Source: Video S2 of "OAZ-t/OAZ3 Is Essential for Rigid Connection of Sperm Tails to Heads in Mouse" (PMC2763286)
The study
OAZ-t is an ornithine decarboxylase antizyme, a type of protein that controls polyamine levels in cells. It is made only in haploid male germ cells, during spermiogenesis. The authors replaced exons 1–5 of the gene with a Neo cassette in mice and examined spermatogenesis, sperm structure, sperm behaviour and fertility.

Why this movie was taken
It shows live sperm from homozygous OAZ-t null males in TYH culture medium. The companion Video S1 shows heterozygous sperm, collected from the cauda epididymis, placed in chamber slides and filmed in real time by light microscopy after 5 h. The same procedure probably applies here, but this caption does not repeat it. No fluorescent marker is mentioned; the green tint is unexplained and should not be read as a reporter. Single panel, 320 by 240 pixels, with no printed clock or scale bar; frame interval and magnification are not given.

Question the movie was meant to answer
What do sperm without OAZ-t look like in culture medium, and do they move, and if so how?

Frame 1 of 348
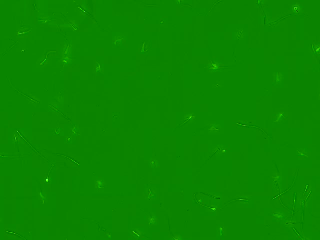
These are mature mouse sperm, each normally built as a hook-shaped head carrying condensed DNA and an acrosome, joined at the neck to a flagellum. The neck's connecting piece anchors the tail in an implantation fossa at the base of the nucleus, so that bending driven by axonemal dynein pushes the head forward; midpiece mitochondria and glycolysis in the principal piece supply ATP. OAZ-t is made only in haploid germ cells, as spermatids assemble these structures. As an antizyme, it would be expected to restrain ornithine decarboxylase and polyamine uptake, so its loss could disturb sperm construction, movement or both. The movie tests whether null sperm are intact and whether their flagella beat.

Spermiogenesis without OAZ-t has still produced long, slender flagella, some straight and others gently curved or looped. Intact sperm are hard to find: several filaments end without an obvious head, and many small, compact bodies show no clear tail. Those bodies could be loose heads, or flagella whose tails are out of focus or tilted out of the focal plane. In the close-up, one bright body lies just beside the end of a filament, with a gap between them. It might be a head that has come loose, but a speck on the glass next to a tail would look the same. A single frame cannot show whether any flagellum is beating.

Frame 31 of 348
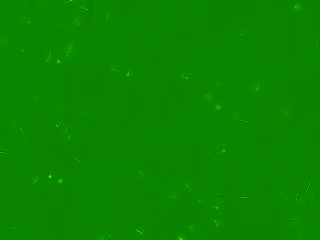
Loss of OAZ-t has not stopped the flagella from producing thrust. Many small bodies, mostly out of focus, travel clear distances, and neighbours near the field centre head different ways, one pair moving in roughly opposite directions. Bulk flow would carry them together, so axonemal dynein is probably driving them. One leads with its bright end and trails a thin filament, as a forward-swimming flagellum would.

This settles what many of the compact bodies are: a head alone cannot swim, so the travelling ones must carry or be flagella, their tails blurred by beating or tilted out of focus. Whether they are intact sperm or headless tails remains unresolved.

Several in-focus filaments only drift slightly and may be stuck or inactive. The gapped body and filament keep their arrangement, so no separation occurs there. The stillness of the first eleven frames is one repeated image, and the picture then renews only about every five frames, so flagellar beats cannot be followed.

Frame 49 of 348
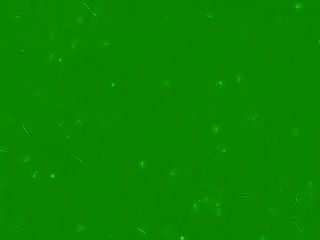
Null flagella keep swimming with their front end leading. Near the field centre, two neighbours move farther apart in opposite directions, and the one that swam away now shows a thin filament trailing behind its bright end. Another, farther to the side, travels with its tail stretched out behind it in the same way. The axoneme is therefore probably still sending bends toward the tail tip, so OAZ-t is not needed for basic motor function.

A bright leading end need not be a head: no hook is resolved, and a midpiece end tilted out of the focal plane could look the same. Several slow filaments have a brighter, thicker stretch that thins into a long tail, as midpiece and principal piece would, with no obvious head beyond it. These may be headless flagella, since the motor and mitochondria lie in the tail itself.

The gapped body and filament remain in place together, so I see no detachment. Repeated frames still prevent beat or speed estimates.

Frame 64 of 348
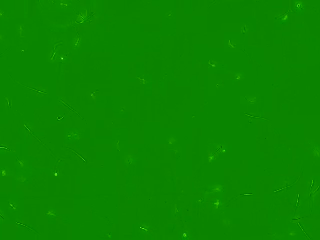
The null flagella fall into two populations: some drive themselves, and others are carried passively. Several extended filaments, and a bright body with a curved tail, shift slightly in the same direction and largely keep their shape, as a weak current would carry them. A nearby small swimmer crosses the field against that drift. Another advances with its bright end first by roughly half the length of a long filament, so dynein-driven thrust persists in these flagella.

This corrects my suggestion that the slow filaments may be stuck: many seem free but inactive. ATP depletion, damage or cell death could each explain this, and without a control here it cannot be assigned to OAZ-t loss.

One short, bright segment bends from a shallow kink into a hook while barely travelling. It may be a midpiece flexing without effective thrust, although rotation could also change its outline. The gapped body and filament stay put while neighbours drift, so they are probably stuck to the glass and say little about head–tail attachment.

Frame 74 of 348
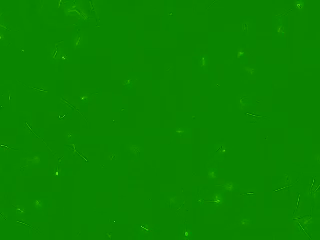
The motile null flagella are probably beating in three dimensions as they advance. The swimmer nearest the field centre changes from a diffuse patch to a stacked pair of spots and then a short crosswise streak. Another changes from a kinked shape to a straight bar while travelling. Rolling or out-of-plane bending could do this; tilt alone could contribute, and rolling would not require a head. One swimmer leaves the stuck gapped pair and blurs, suggesting a change of depth, while another still leads with its bright end and trails its tail.

Propulsion and travel do not always go together. One bright body in the lower field stays almost in place, yet its outline changes and a fine process now appears beside it, so it may be tethered or weakly beating, unless a neighbour overlaps it.

The small hooked segment largely keeps its bend while drifting with the inactive filaments, weakening my reading that it flexes actively.

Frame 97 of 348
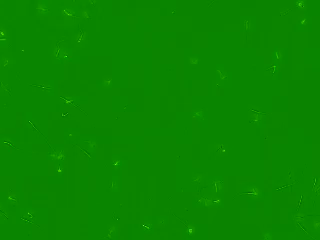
Dynein-powered swimming continues in the null flagella, and swimmers crossing inactive filaments can imitate both attachment and bending. One swimmer travels to the tip of a drifting, apparently headless filament, which now seems to carry a bright head. Another comes to lie across a long filament. A third pulls away from what looked like a kinked filament, leaving a straight one behind. A bright spot on a filament is therefore weak evidence of an intact neck; only shared movement over time would support attachment.

Motile flagella keep independent courses: two approach each other from different directions, while another crosses the field and sharpens, probably by changing depth. The inactive filaments, the hooked segment and the bright body with a curved tail all shift slightly together, supporting passive drift. That body does not follow a swimmer passing close by, so the two are not visibly linked. Whether the swimmers carry heads remains unresolved.

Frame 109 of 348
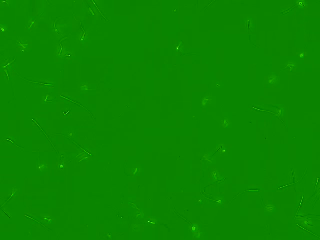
Swimmers leave the inactive flagella they had crossed and uncover tails with no visible head, which strengthens the reading that some null tails are headless. The bright "head" at the tip of one drifting filament swims off as a diffuse body, leaving a thick stretch that tapers into a thin tail, probably midpiece and principal piece. A second swimmer crosses another such filament and moves beyond it without dragging it along. Headlessness remains an inference, since a head tilted out of focus could be missed, and whether loss occurred in the testis, epididymis or medium cannot be seen.

Motile flagella keep generating thrust: two meet, overlap and separate, and one near the field centre travels on with a faint tail trailing its angled bright end. Another advances as a compact spot, its tail presumably out of focus.

The bright body with a curved tail keeps its loop while drifting only slightly, making it a candidate intact but immotile sperm. Shared drift alone cannot prove its neck is sound.

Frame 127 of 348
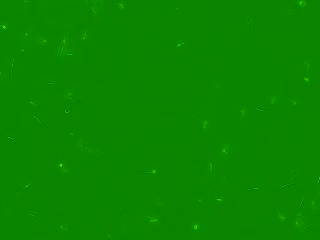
Dynein-driven swimming continues, and crossings again complicate the reading of heads. The bright patch on one long filament swims off sideways, leaving the filament in place: a thick stretch, probably midpiece, tapering into a thin tail with no visible head. Meanwhile another swimmer reaches the thick end of a different filament, where it now imitates a head. These tails therefore look headless for the same reason as before, though defocus could still hide a head.

The motile flagella follow independent courses. Near the field centre, one advances with a bright point leading and its tail trailing almost straight, after passing through short streak and kinked shapes, consistent with rolling or tilting while beating. Two others near the side meet, overlap and separate without either visibly stopping.

The gapped pair has changed: its bright body stays put, but the filament is no longer resolved and a diffuse halo surrounds the body. I earlier called both stuck to the glass; that now seems safe only for the body. The filament may have left, tilted or been obscured by a swimmer, so detachment is not shown.

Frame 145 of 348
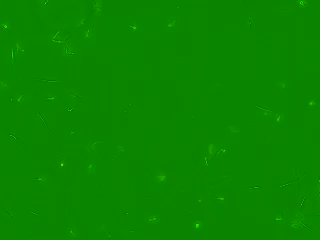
The null filament in the gapped pair has come back into view on the same side of its bright body, which has not moved. My previous suggestion that the filament may have left now looks unlikely; it was probably tilted out of focus or obscured by the swimmer whose halo has cleared. Its thick end now seems to touch the body. A tail held by a stuck head would look like this, but so would a tail lying against a speck on the glass, and only movement of the two together would show a neck.

Other swimmers keep unmasking apparently headless tails. One has left the thick end of a drifting filament, which again shows no visible head. At another filament, a passing flagellum briefly forms a false hook at the thick end and then moves beneath it.

Thrust still varies between flagella. Several cross the field, while a short segment near the gapped pair travels little as it changes from a near-straight bar to a kink. It may be bending actively without effective propulsion, although rotation or replacement by another swimmer could produce the same change.

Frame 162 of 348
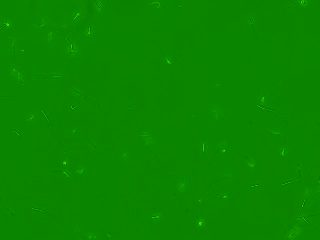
The null sperm population still contains full-length tails, and some of the short segments were midpieces whose thin principal pieces had been lost to compression. One short drifting filament now shows a long, curved tail, and another near the side continues into a gentle S-shape; neither has a visible head at its thick end.

Two bright bodies in the lower field now show tails reaching them, one looped and one nearly straight, making them candidates for intact but immotile sperm. The looped one is the body I had suspected of being tethered or weakly beating; the fine process beside it was its own tail, and it shifts by the same small amount as the inactive filaments, so active beating now looks unlikely.

Thrust persists elsewhere: two swimmers hold steady courses in different directions, bright end first with a faint tail behind, fitting sustained dynein activity. Another swimmer passes the gapped body and moves off. When the filament reappears, its thick end no longer touches the body but lies a little beyond it, diffuse and probably tilted, while the body has not moved. The tail has therefore shifted without it, which weakens the reading of a head and tail still joined.

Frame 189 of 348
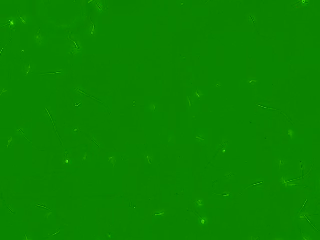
Dynein-powered swimming in the null flagella is directionally steady, even though their outlines keep changing. Two swimmers near the side pass close to each other and keep opposing courses; one goes from a patch to a streak to a compact spot while holding its path. Another descends from above the field centre, bright end mostly leading. Such persistence implies sustained ATP supply and bend propagation, with rolling or tilting probably causing the outline changes.

Thrust varies in strength. Near the gapped body, a short bar blurs, turns crosswise and advances only about a quarter of a long filament's length, on a course of its own rather than along the slight drift of inactive tails. It can be followed back to the segment I suggested was bending without effective propulsion, so that flagellum is instead swimming slowly or partly in depth.

One drifting tail is left with a bare thick end after a swimmer passes, while another tail gains a false head as a swimmer arrives. The looped candidate drifts only slightly. The gapped body stays put, with the filament's diffuse thick end still lying beyond it and out of contact.

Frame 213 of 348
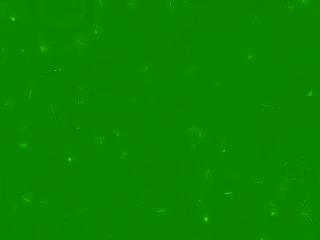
The null flagella still produce steady thrust, but its strength differs between neighbours in the same medium. The swimmer descending near the field centre covers roughly the length of a long filament, while the slow segment beside the gapped body gains only about a quarter of that. The slow segment does continue to advance, which supports weak swimming rather than flexing in place. Lower ATP supply, a less effective waveform, drag near the glass or travel in depth could each slow it. By the end the two lie side by side, and this is no evidence of attachment. Two other swimmers move the opposite way, one along a gently curved path, so flow cannot explain these tracks.

Another false head has resolved: the bright patch at the thick end of one filament swims away as an angled streak, exposing a bare midpiece-like end while a second swimmer crosses.

The looped and straight-tailed candidates drift with the inactive tails, without clear beating. The gapped body does not drift; the filament's thick end has edged a little farther beyond it, although its thin tail is again hard to resolve.

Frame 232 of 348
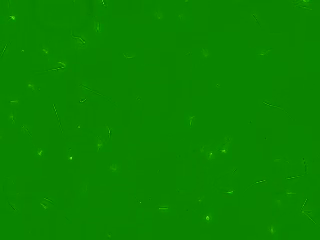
Dynein-driven swimming persists, and the null flagella again behave as separate units when they meet. The two that lay side by side near the field centre part: the slow one carries on along its own course, advancing only a short way, while the other continues its descent and reaches the side of the gapped body, so they were not joined. Elsewhere two swimmers converge, merge into one diffuse patch and separate again, one emerging as a sharp bowed segment. Whether they crossed or deflected each other cannot be told.

Chance contact still mimics whole sperm. One swimmer reaches the bare thick end of a long inactive tail and now looks like a hooked head on it. Another lines up with the thin end of a filament, the wrong end for a head, and moves on while that tail stays.

The inactive tails and the looped candidate drift together, whereas the gapped body stays put, so it is still probably stuck. The small hooked segment alternates between deeper and shallower bends without travelling, too slightly to prove beating.

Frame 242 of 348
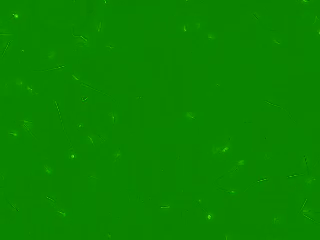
Motile null flagella keep swimming, and one directly supports my reading that chance contact can mimic a whole sperm. The swimmer that looked like a hooked head straightens, extends beyond the inactive tail's thick end and leaves, exposing a bare end. It then approaches the thick end of the next long filament, where it could be mistaken for a head again. A diffuse swimmer also reaches the thick end of a third filament.

The opposite error occurs at thin ends. One swimmer runs alongside a tail and ends up beyond its tapering tip. A compact bright body also lines up with the thin end of another filament; both shift only slightly, as the drifting tails do. Because the connecting piece lies at the midpiece end, this is probably alignment or sticking, not a neck.

Thrust remains uneven: the swimmer beside the gapped body passes it and continues, while another near the field centre barely advances despite changing outline. The gapped body stays put.

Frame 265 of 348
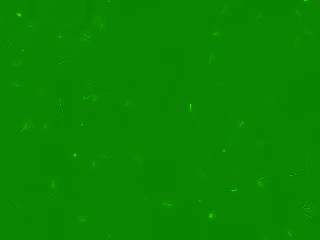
Some motile null flagella keep a full-length tail. The slow swimmer near the field centre sharpens into a thick leading stretch with a thin tail far behind it, having advanced only about its own bright length. That build fits a midpiece and principal piece; no hooked head is resolved. Its neighbour leaves the gapped body and swims well clear, so weak thrust here is not shared by all.

Passing swimmers still create and remove false heads. The one at the thick end of the long filament moves on to lie beside the small hooked segment, leaving a bare end, while another arrives at a second filament's thick end. A third passes the compact body aligned with a thin tail tip without dragging it along.

A bright body near the field's corner now shows a tail and drifts with the inactive filaments, making it another candidate intact but immotile sperm. A smaller body has a curved filament leading toward it, but their connection is unresolved.

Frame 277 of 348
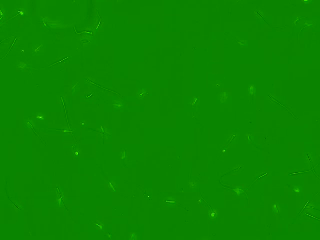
Some motile null sperm have assembled a full-length flagellum that still propels them. One swimmer that had been only a compact spot now leads with a bright, pointed end and trails a long, nearly straight tail. Another holds a steady course away from the inactive tails, passing from patch to sharp bar with a faint tail behind. The less compressed picture probably uncovers these tails; they have not newly formed. Neither leading end resolves as a hooked head.

The slow swimmer near the field centre hardly advances, yet its thick stretch goes from straight to angled against the trailing tail. This could be midpiece bending with little thrust, or slow rolling.

The first full-length swimmer now crosses an inactive filament's thin end, while the one beside the small hooked segment leaves it behind. The gapped body stays put, but its filament is now clear on the opposite side from where it began: the thick end lies well beyond the body and the thinner part points back toward it. A neck would join the body to the thick end, so the filament has drifted past a fixed object and is not tethered to it by a connecting piece. A diffuse patch, probably a passing swimmer, now covers the looped candidate's body, hiding its neck.

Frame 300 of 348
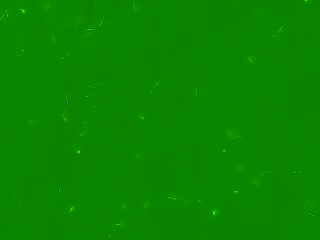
Dynein-powered swimming stays strong in the null flagella. Near the gapped body, one swimmer climbs while its neighbour descends over the same interval, so self-propulsion rather than flow explains their tracks. The slow full-length swimmer near the field centre gains only about its own bright length, yet that stretch tilts to one side, then back to the other. This side-to-side swing favours a beating midpiece, although slow rolling remains possible.

Passing swimmers again leave inactive tails behind. One slides along a lower filament and off toward its thin end, exposing a bare, thick end that tapers into a tail. Another comes to lie against a long filament's side.

The patch over the looped candidate has cleared, and its tail still leads to the bright body, which has barely moved. This keeps it a candidate intact, immotile sperm. The gapped body also stays put, while the descending swimmer comes to lie over the thick end of the filament that had drifted past it and hides that end.

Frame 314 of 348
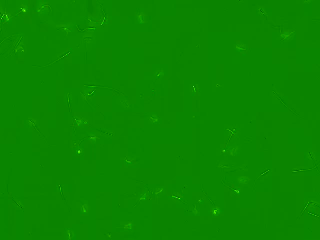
Dynein-driven thrust continues in the null flagella. Near the gapped body, one swimmer heads off sideways while another below it travels the opposite way. Lower down, two move roughly in parallel, one trailing a thin tail behind its bright end. The slow swimmer near the field centre gains less than its own bright length, although its front stretch kinks.

Swimmers again leave inactive tails behind: a bright body at one filament's thin end departs, while another swimmer slides off the tail of the next filament up.

The small hooked segment opens into a wider V, and a faint filament now runs from it. It is probably a bent midpiece with its principal piece rather than a fragment, unless another tail lies there.

The gapped body stays put. The filament beyond it comes back into view, probably the same one, with its thick end well clear of the body and crossed by a short bright bar, while its thinner part points toward the body. This again places the body at the wrong part of the tail to be its head.

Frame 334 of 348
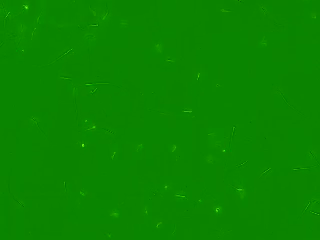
Null flagella still turn dynein-driven bending into thrust, and the tail trails as it should. One swimmer advances from a kinked patch to a straight bar near the field centre, covering about three-quarters of a long filament's length, with a faint tail behind it. Another climbs past it from the lower field while two neighbours creep only short distances, so thrust stays uneven. The slow swimmer gains a little more than its own bright length and swings its front stretch to the other side, again favouring weak beating or slow rolling.

The crossing swimmers have left the filament beyond the gapped body, which now stands more upright and in focus. Its thick end has drifted farther from the body, and its thin part passes beside the body without joining it. The thick end finishes in a small bend, which could be a bent midpiece tip or a small head; the picture is too coarse to choose.

One swimmer lies briefly against the compact body at a thin tail tip; a streak, probably the same swimmer, then turns toward another filament's end, leaving that body merely drifting. The straight-tailed candidate's tail is now faint, and a diffuse patch overlaps the looped one, so neither shows detachment.

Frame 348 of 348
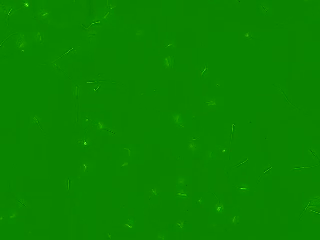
The null flagella are still converting dynein-driven bending into thrust as the record ends. Near the field centre one swimmer climbs steadily by about two-thirds of a long filament's length, while a straight bar travels sideways and softens into a patch, probably by rolling or changing depth. Two others approach from different sides, come close and end as a curved and a short streak; whether they crossed or turned cannot be told.

Chance contact still imitates structure. One swimmer brings its bright end to an inactive filament's thin end, its own faint tail trailing behind, so the two resemble a single sharply bent flagellum. A diffuse swimmer also leaves the looped candidate, whose bright end now looks like a short bar, much like the bare midpieces elsewhere. That weakens the case for a head on it. It shifts only with the slow drift, whereas the gapped body does not move at all and the filament beyond it draws slightly farther away.

Overall, the movie supports motility without OAZ-t and suggests many headless tails. No swimmer resolved a hooked head, so independently swimming tails are likely but unproven at this resolution. Normal speed, waveform and fertilising ability remain untested here.

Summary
A sperm flagellum carries its own motor: axonemal dynein bends it, using ATP from midpiece mitochondria and principal-piece glycolysis. The connecting piece normally joins it to the head. OAZ-t null males still build long flagella (frame 1), and many generate thrust. After the repeated opening image, swimmers travel in every direction, so flow cannot explain their tracks. They persist to frame 348, with thrust differing between neighbours: one slow flagellum, followed from about frame 145 to the end, covers ground at roughly 40% of the usual swimming rate.

Other flagella do not visibly beat and share one slow drift, adding up to about a tail length over the movie. Many show a thick, probable midpiece tapering into a thin tail, with no visible head. Passing swimmers repeatedly created false heads on these tails, then left bare ends (frames 97–145 and 242–265). Some swimmers trail full-length tails (frames 265–277), but none resolves a hooked head. A few bright bodies with tails may be intact, immotile sperm. One bright body beside a filament's end never moved, while that filament's thick end drifted past and away (frames 145–348), so it is not a head held on that tail and may be a speck on the glass. No head was clearly seen to come off a tail. Times are frame numbers because no interval is given.

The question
The movie answers partly. Movement is clear: many null flagella swim independently, usually bright end first with the tail trailing, while others only drift (frames 31–74, 189–213 and 265–348). Changing outlines suggest rolling, tilting or three-dimensional beating, but the picture renews only about every five frames, so beat frequency, waveform and true speed cannot be measured.

Appearance is less certain. Many tails look headless, best supported where swimmers leave bare thick ends (frames 109, 127 and 265). In the companion heterozygous movie, inactive sperm end in a tip about three times as wide as the bare ends here, which supports missing heads, although focus and contrast differ between the two. Swimmers here cover ground at least as fast as the heterozygous ones, if both share scale and frame rate, though few heterozygous swimmers could be tracked. Swimming by headless tails is therefore likely but unproven in any single flagellum, and known elsewhere: headless flagella from Sun5-null mice are also motile [PMC5634783]. Fertilising ability is not tested.

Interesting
1. Apparently headless tails keep a thick, midpiece-like end (frames 109 and 265). The weak point may therefore be the connecting piece or implantation fossa, rather than the tail itself. Moderately sure. A bright end is not proof of a head, because headless flagella can carry a drop of residual cytoplasm that looks like one [PMC5634783]. DNA and mitochondrial dyes, plus electron microscopy of testicular and epididymal sperm, could show where and when heads are lost.

2. Active, slow and inactive flagella share one medium (frames 189–213). They may differ in ATP, axonemal integrity or survival. The differences are fairly sure; their cause is unknown. Inactive sperm are also common in the heterozygous movie, so inactivity need not come from losing OAZ-t. Single-cell tracking with viability and ATP measurements, and demembranated tails reactivated with ATP, could separate these causes.

3. The slow full-length swimmer swings its front stretch from side to side with little advance (frames 277–334). Without a head, altered drag or anchoring might let the midpiece swing more, wasting thrust. This is speculative, since slow rolling could look similar and faster neighbours also show no head. High-speed imaging of DNA-stained null sperm and mechanically decapitated control sperm could test it.

